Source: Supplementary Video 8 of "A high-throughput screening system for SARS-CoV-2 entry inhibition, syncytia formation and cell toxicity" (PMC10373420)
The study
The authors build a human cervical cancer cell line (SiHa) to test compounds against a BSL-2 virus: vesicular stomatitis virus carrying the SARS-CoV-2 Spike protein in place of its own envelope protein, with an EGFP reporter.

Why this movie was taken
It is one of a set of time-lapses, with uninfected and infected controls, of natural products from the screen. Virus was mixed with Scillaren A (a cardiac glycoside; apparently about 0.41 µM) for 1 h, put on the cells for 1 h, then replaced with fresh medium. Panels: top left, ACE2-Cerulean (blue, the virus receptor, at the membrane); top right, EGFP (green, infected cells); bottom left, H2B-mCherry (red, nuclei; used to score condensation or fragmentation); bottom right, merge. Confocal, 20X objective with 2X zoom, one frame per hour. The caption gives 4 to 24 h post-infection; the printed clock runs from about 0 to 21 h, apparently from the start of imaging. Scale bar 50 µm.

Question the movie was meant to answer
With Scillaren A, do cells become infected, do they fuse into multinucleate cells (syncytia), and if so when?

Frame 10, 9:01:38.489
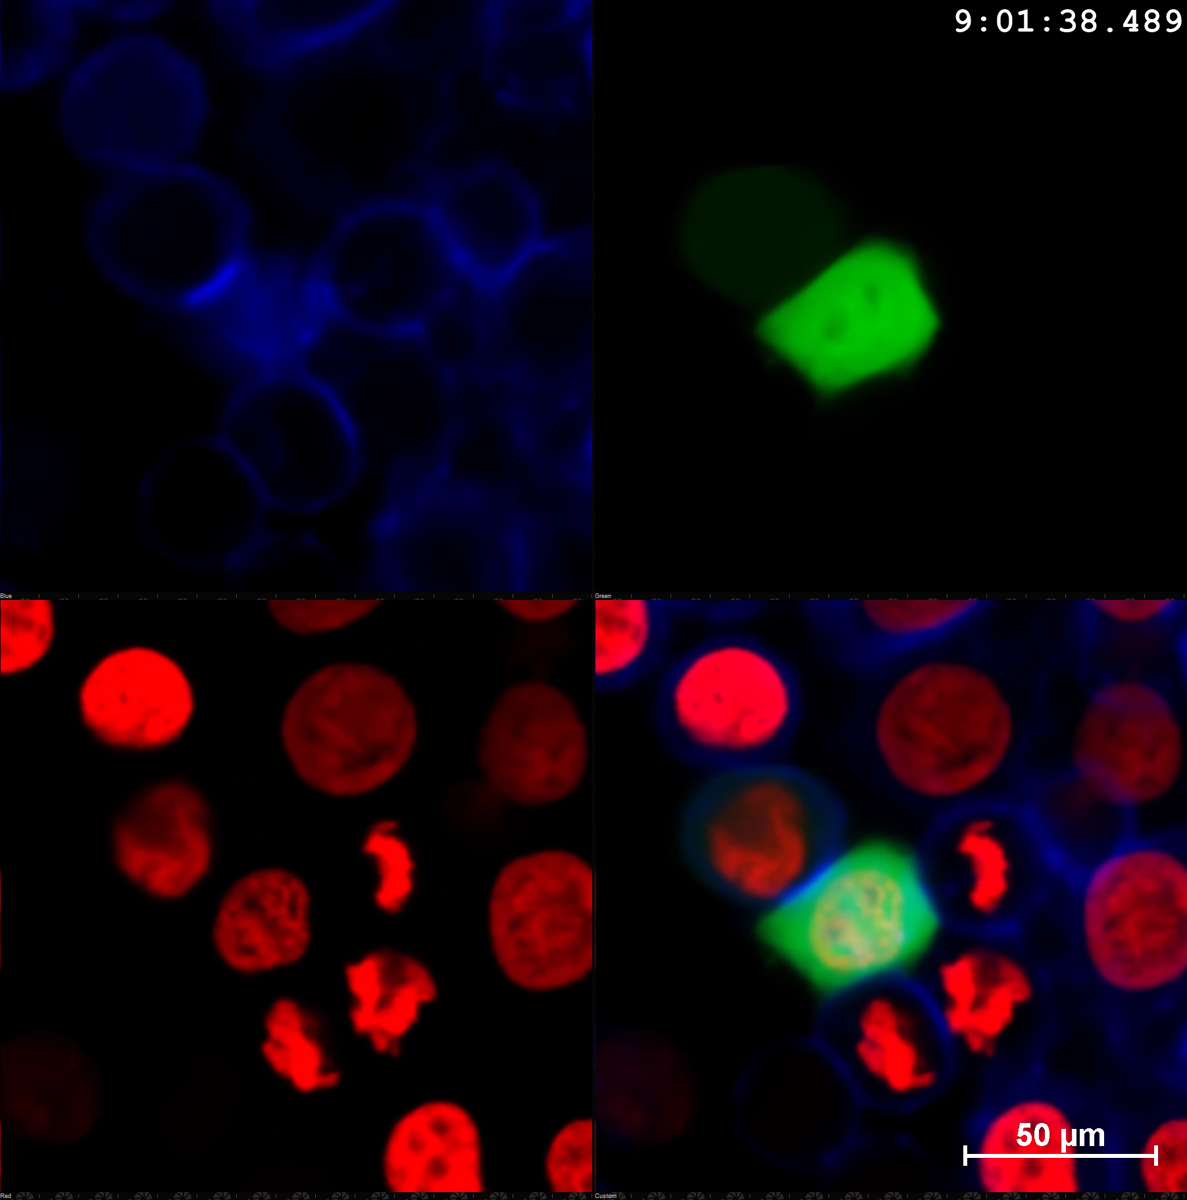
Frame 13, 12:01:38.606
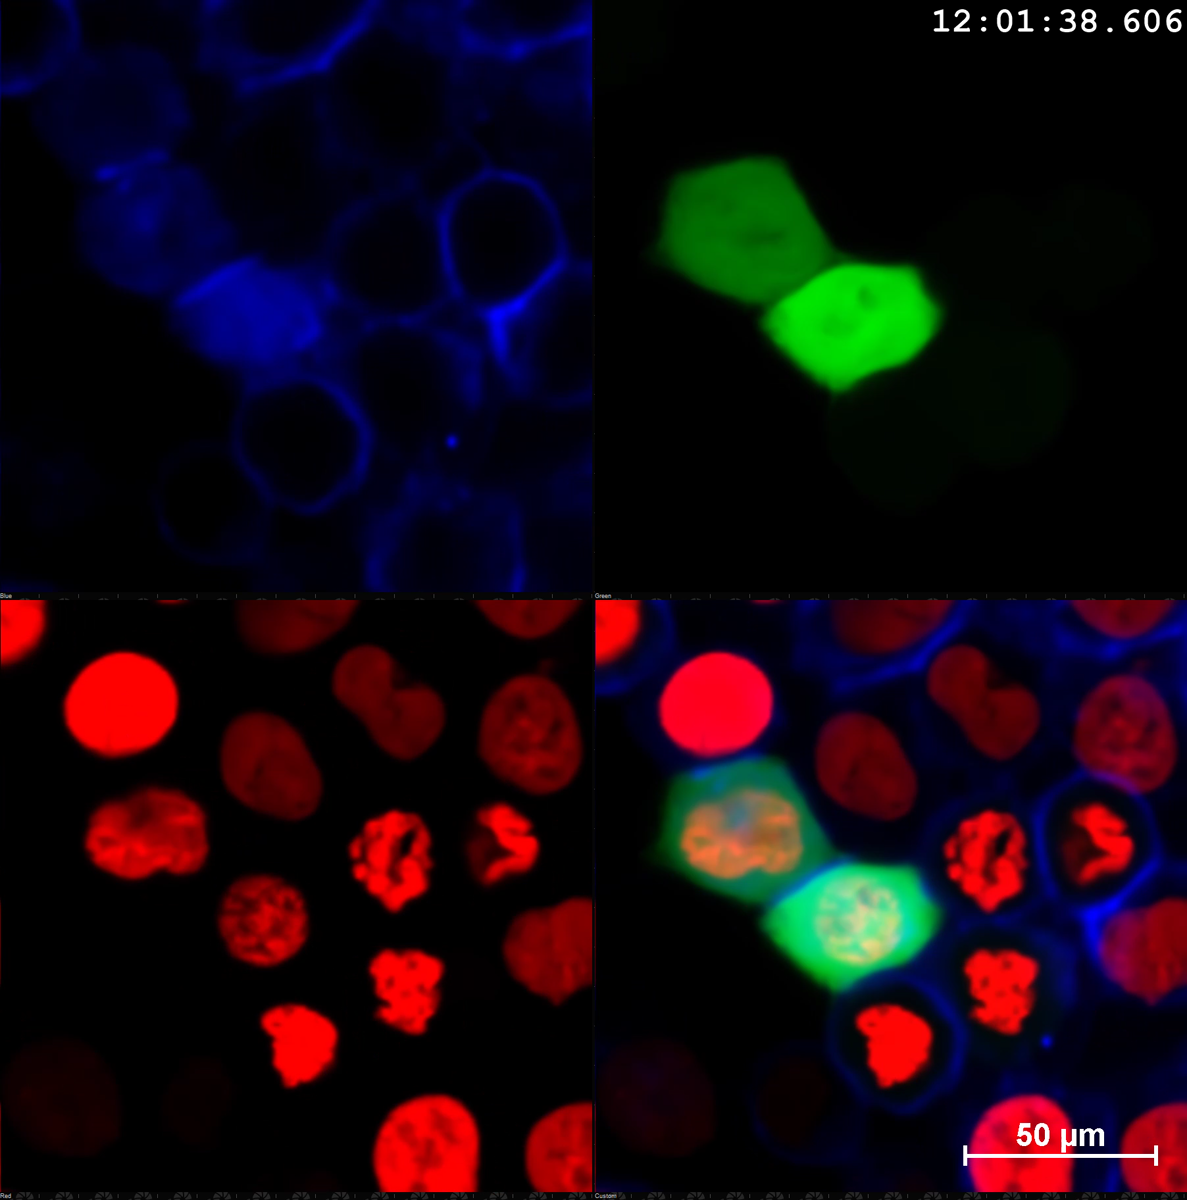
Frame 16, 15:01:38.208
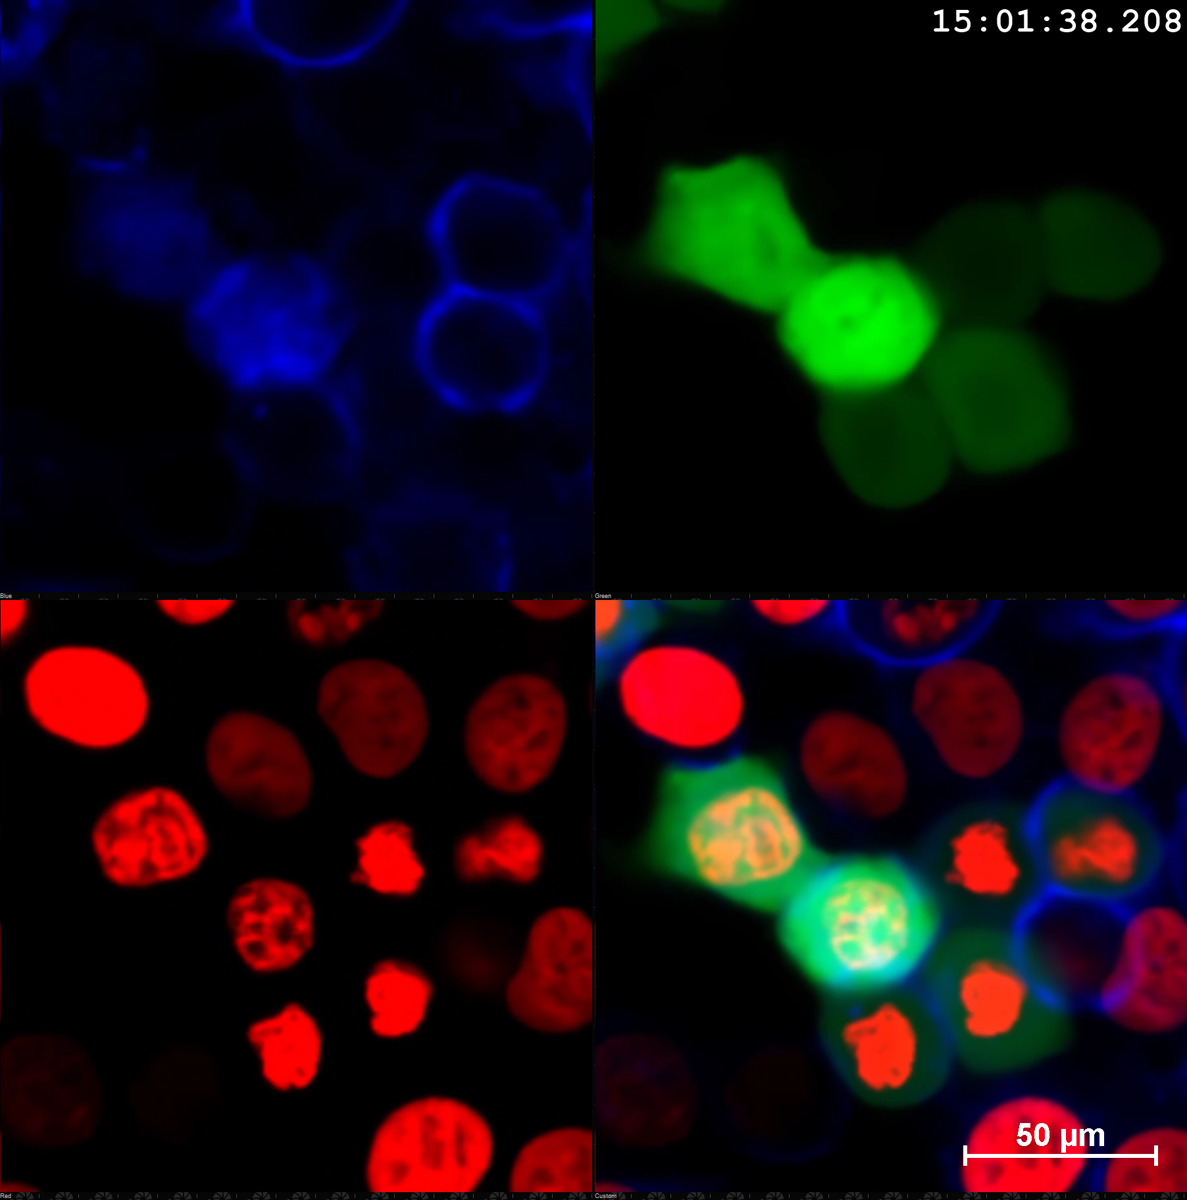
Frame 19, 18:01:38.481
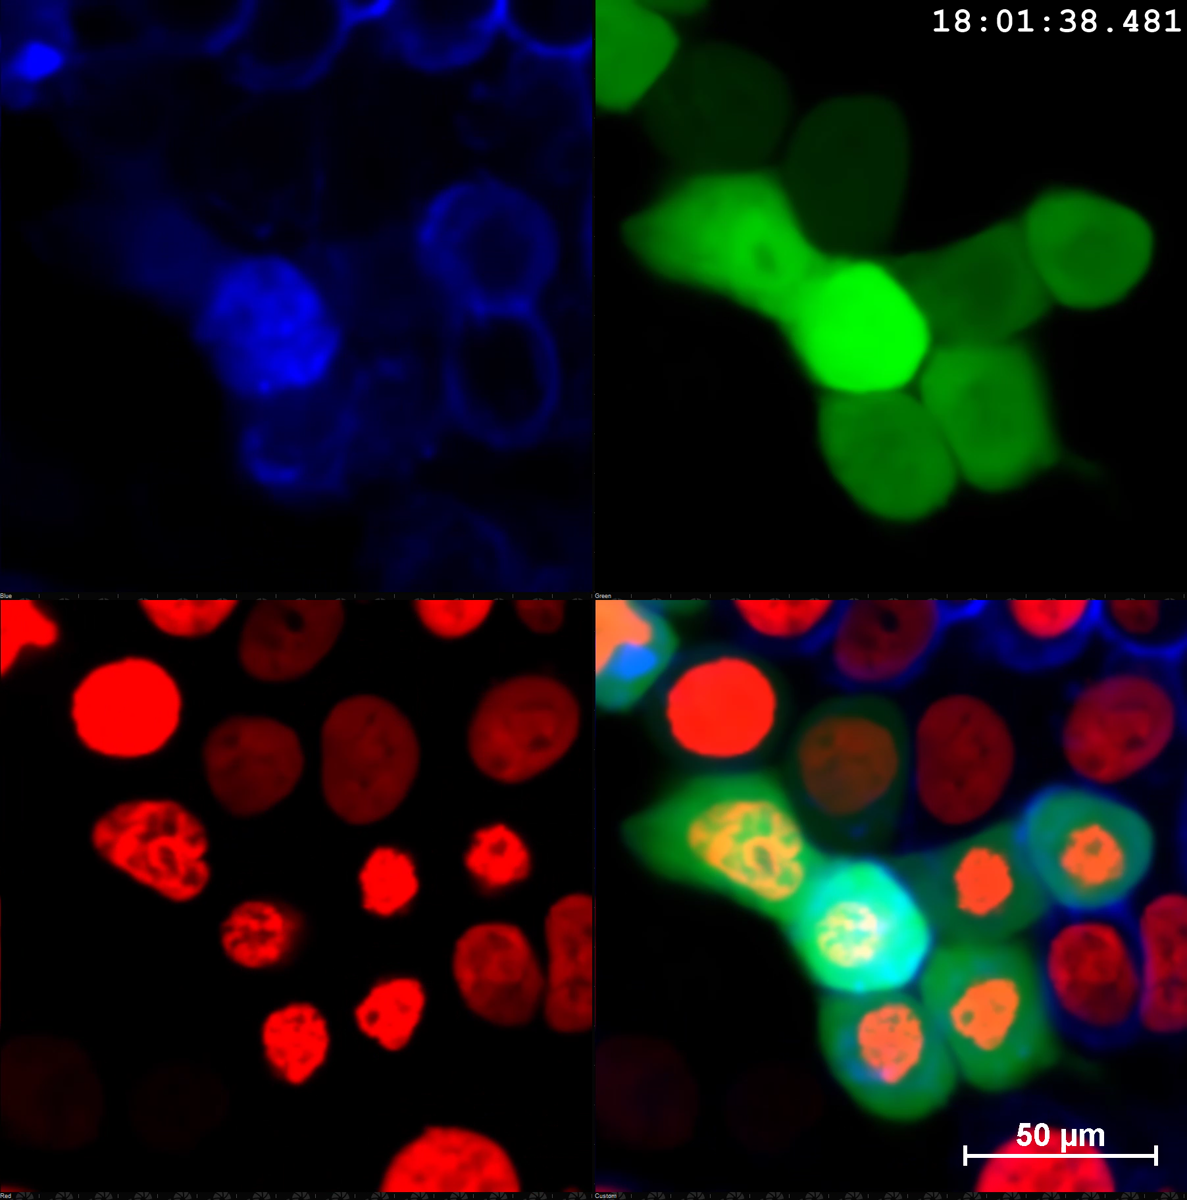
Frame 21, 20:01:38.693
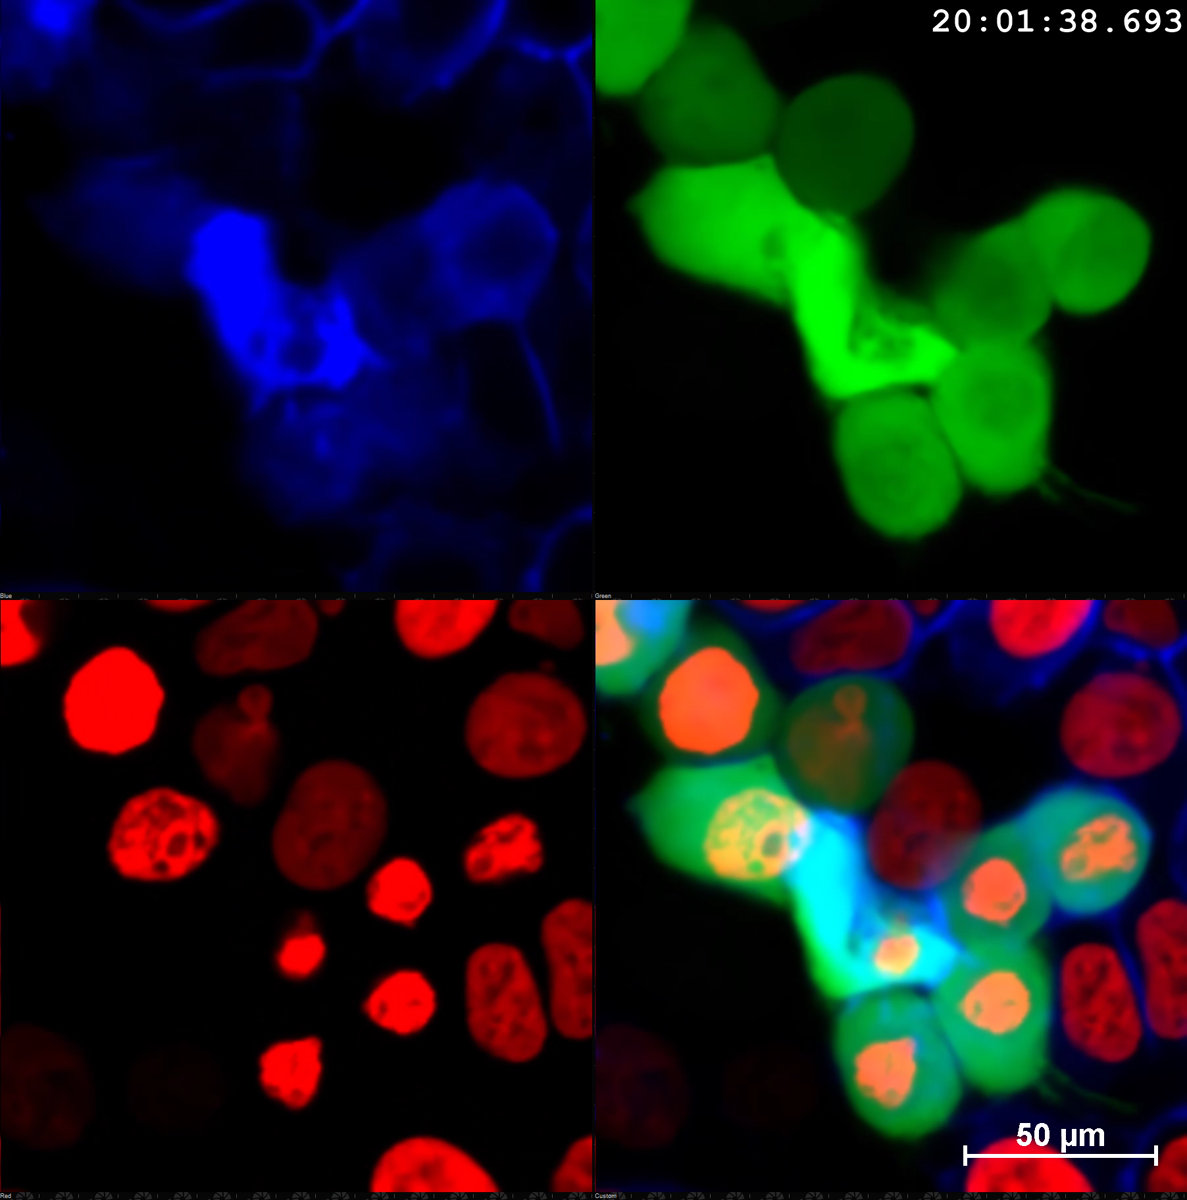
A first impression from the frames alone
Daughter chromatin stays condensed for 11-13 h after separation, with clumping seen before EGFP. Two neighbouring cells separate their chromosomes at about 8 h and 9-10 h. All four masses stay compact and lumpy to 21 h, and some tighten, while the cells stay alive enough to make more EGFP each hour. EGFP-negative cells in the same field rebuild smooth nuclei within about an hour (edge cells at 4 h, 12 h, 16 h and 18 h, and the pair dividing at 11 h). The failure is therefore local to cells that become infected, and it is visible 2-3 h before EGFP. VSV matrix protein is known to bind Rae1 and Nup98, so blocked nuclear reassembly by early viral protein is a plausible guess. The drug, alone or combined with infection, could also do it: the notes report clumped daughters with almost no EGFP under the related glycoside proscillaridin, and an infected untreated pair that did rebuild nuclei. A drug-virus combination is therefore worth testing.

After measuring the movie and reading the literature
Cells dividing during virus infection keep shrunken nuclei
In two movies, all five trackable daughter cells whose virus reporter appeared during or within three hours of division kept small dense nuclei, while 13 of 17 daughters that lit up later or never rebuilt theirs; four in one untreated movie broke the pattern.

What cannot be tested here comes first: no envelope, import or mitotic marker, no drug-only movie, no mutant virus, and no direct record of when a cell was infected. What follows concerns size and density of H2B masses, and timing of EGFP.

After chromosomes separate, a human cell normally re-expands its nucleus within about an hour. In the Scillaren A movie four of four daughters of two mothers beside the first infected cell do not. Their chromatin loosens 1.4-2 fold over 1-2 hours, stops below about 4900 px, and shrinks to 3000-3500 px by 21 h, about 40% of a normal nucleus. The cells still gain EGFP every hour. The result holds across thresholds and is not a focus effect.

Two sisters separating at 11 h in the same field rebuild to 7400-7900 px in one hour. One becomes green, but about 5 h after division; in the affected daughters EGFP appears after 2-3 h. As EGFP takes about 5 h after virus addition (paper), the affected mothers were probably infected before dividing. That is inference.

Across movies, daughters green during or within 3 h of separation stay small in 5 of 5 trackable cases (3 mothers, 2 movies). The fifth is untreated: it loosens to 4533 px, then falls to 2573 px, 29% of normal. So the drug may not be required, but that rests on one cell. Daughters that turn green later or never rebuild in 13 of 17 cases, including six of six in the uninfected movie.

The four exceptions matter. All are in untreated Video 2: one pair stays at 50-60% of the median for about 8 h, another at about 60-80%, without early EGFP. Either these cells carried infection long before reporter, or stress or prolonged mitosis can also give small daughters. A clumped pair under proscillaridin is left out because its green is too faint to time. A Video 4 pair divided before frame 1 looks rebuilt yet turns green by about 5 h.

Late condensation of infected nuclei, scored by the paper as up to 17%, probably contributes to the later shrinkage; a rebuilt sister also shrinks once green.

The source paper does not discuss this. A review I opened says VSV M inhibits mitotic progression through Rae1-Nup98; the primary 2009 paper could not be opened. Small dense daughters after separation were not found in the searches. This is a new case of a known kind, with cause untested.

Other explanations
1. Ordinary late condensation or death of infected cells (about 0.2 as sole cause). For: infected interphase nuclei also shrink (first infected cell 8147 px at f8 to 3980 at f20; C1 after turning green); the paper reports virus-induced condensation up to 17%. Against: the daughters fail within 1-2 h of division, before visible EGFP, never reach interphase size, and make EGFP for about 10 h. It may explain the second shrinkage.
2. Scillaren A alone (about 0.05). Against: C1 and C2 rebuild in the same well; drug-alone condensation is near baseline at low dose (Supp. Fig. 4). No drug-only movie exists to test it directly.
3. Drug plus virus needed (about 0.15). For: the densest, lumpiest masses are in the Scillaren A movie and 4 of the 5 daughters are from it. Against: a single untreated daughter.
4. Stress or mitotic error not due to infection, e.g. phototoxicity or prolonged mitosis (about 0.15). For: Video 2 d1/d2 and early a/b, and a mitotic cell lasting over 20 h there without visible EGFP. Against: 0 of 6 in uninfected Video 3.
5. Focus, saturation or segmentation as the cause of the size gap: rejected.

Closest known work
Nearest opened: PMC3738964 (passages read), a review stating that VSV M inhibits mitosis progression via Rae1-Nup98, citing Chakraborty et al. 2009 EMBO Rep, "Vesicular stomatitis virus inhibits mitotic progression and triggers cell death". That primary paper was not opened and a title search did not return it, so it may already show this. Same: virus and disturbed mitosis. Left as possibly new: small dense daughter nuclei after chromosomes have separated, visible before the reporter, in cells that go on making EGFP.
PMC6364032 (passages read): G2/M arrest helps VSV-M51 mutant replication; the reverse direction.
Abstract only: PMC3460625 (M-Rae1-Nup98 and transcription); PMC11429855 (RanGAP1 or Nup93 degraded at mitotic exit, no virus); PMC11897408 (lowering eIF4A slows decondensation, no virus).
Searches in checks returned no report of VSV-infected daughters failing to rebuild nuclei; the index covers open papers only.

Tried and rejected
Focus loss: integrated H2B of A1, A2 and B1 not lost. Segmentation threshold: holds at 30, 45 and 60%. Repeated frames: none. Drug alone as sufficient: C1 and C2 rebuild in the same field. First reader's "infected untreated pair that did rebuild": for the pair green during division in Video 4, the one daughter that can be followed did not (2573 of 8748 px); an earlier pair, divided before frame 1, did look rebuilt. Counting the Video 9 clumped pair as infected: dropped, because its trace green is too weak and late to time. Strict rule "small only if EGFP comes early": rejected, 4 exceptions in Video 2. Left daughter of the Video 4 pair: lost to tracking, apparently into a syncytium. Video 1: nuclei too small to score.

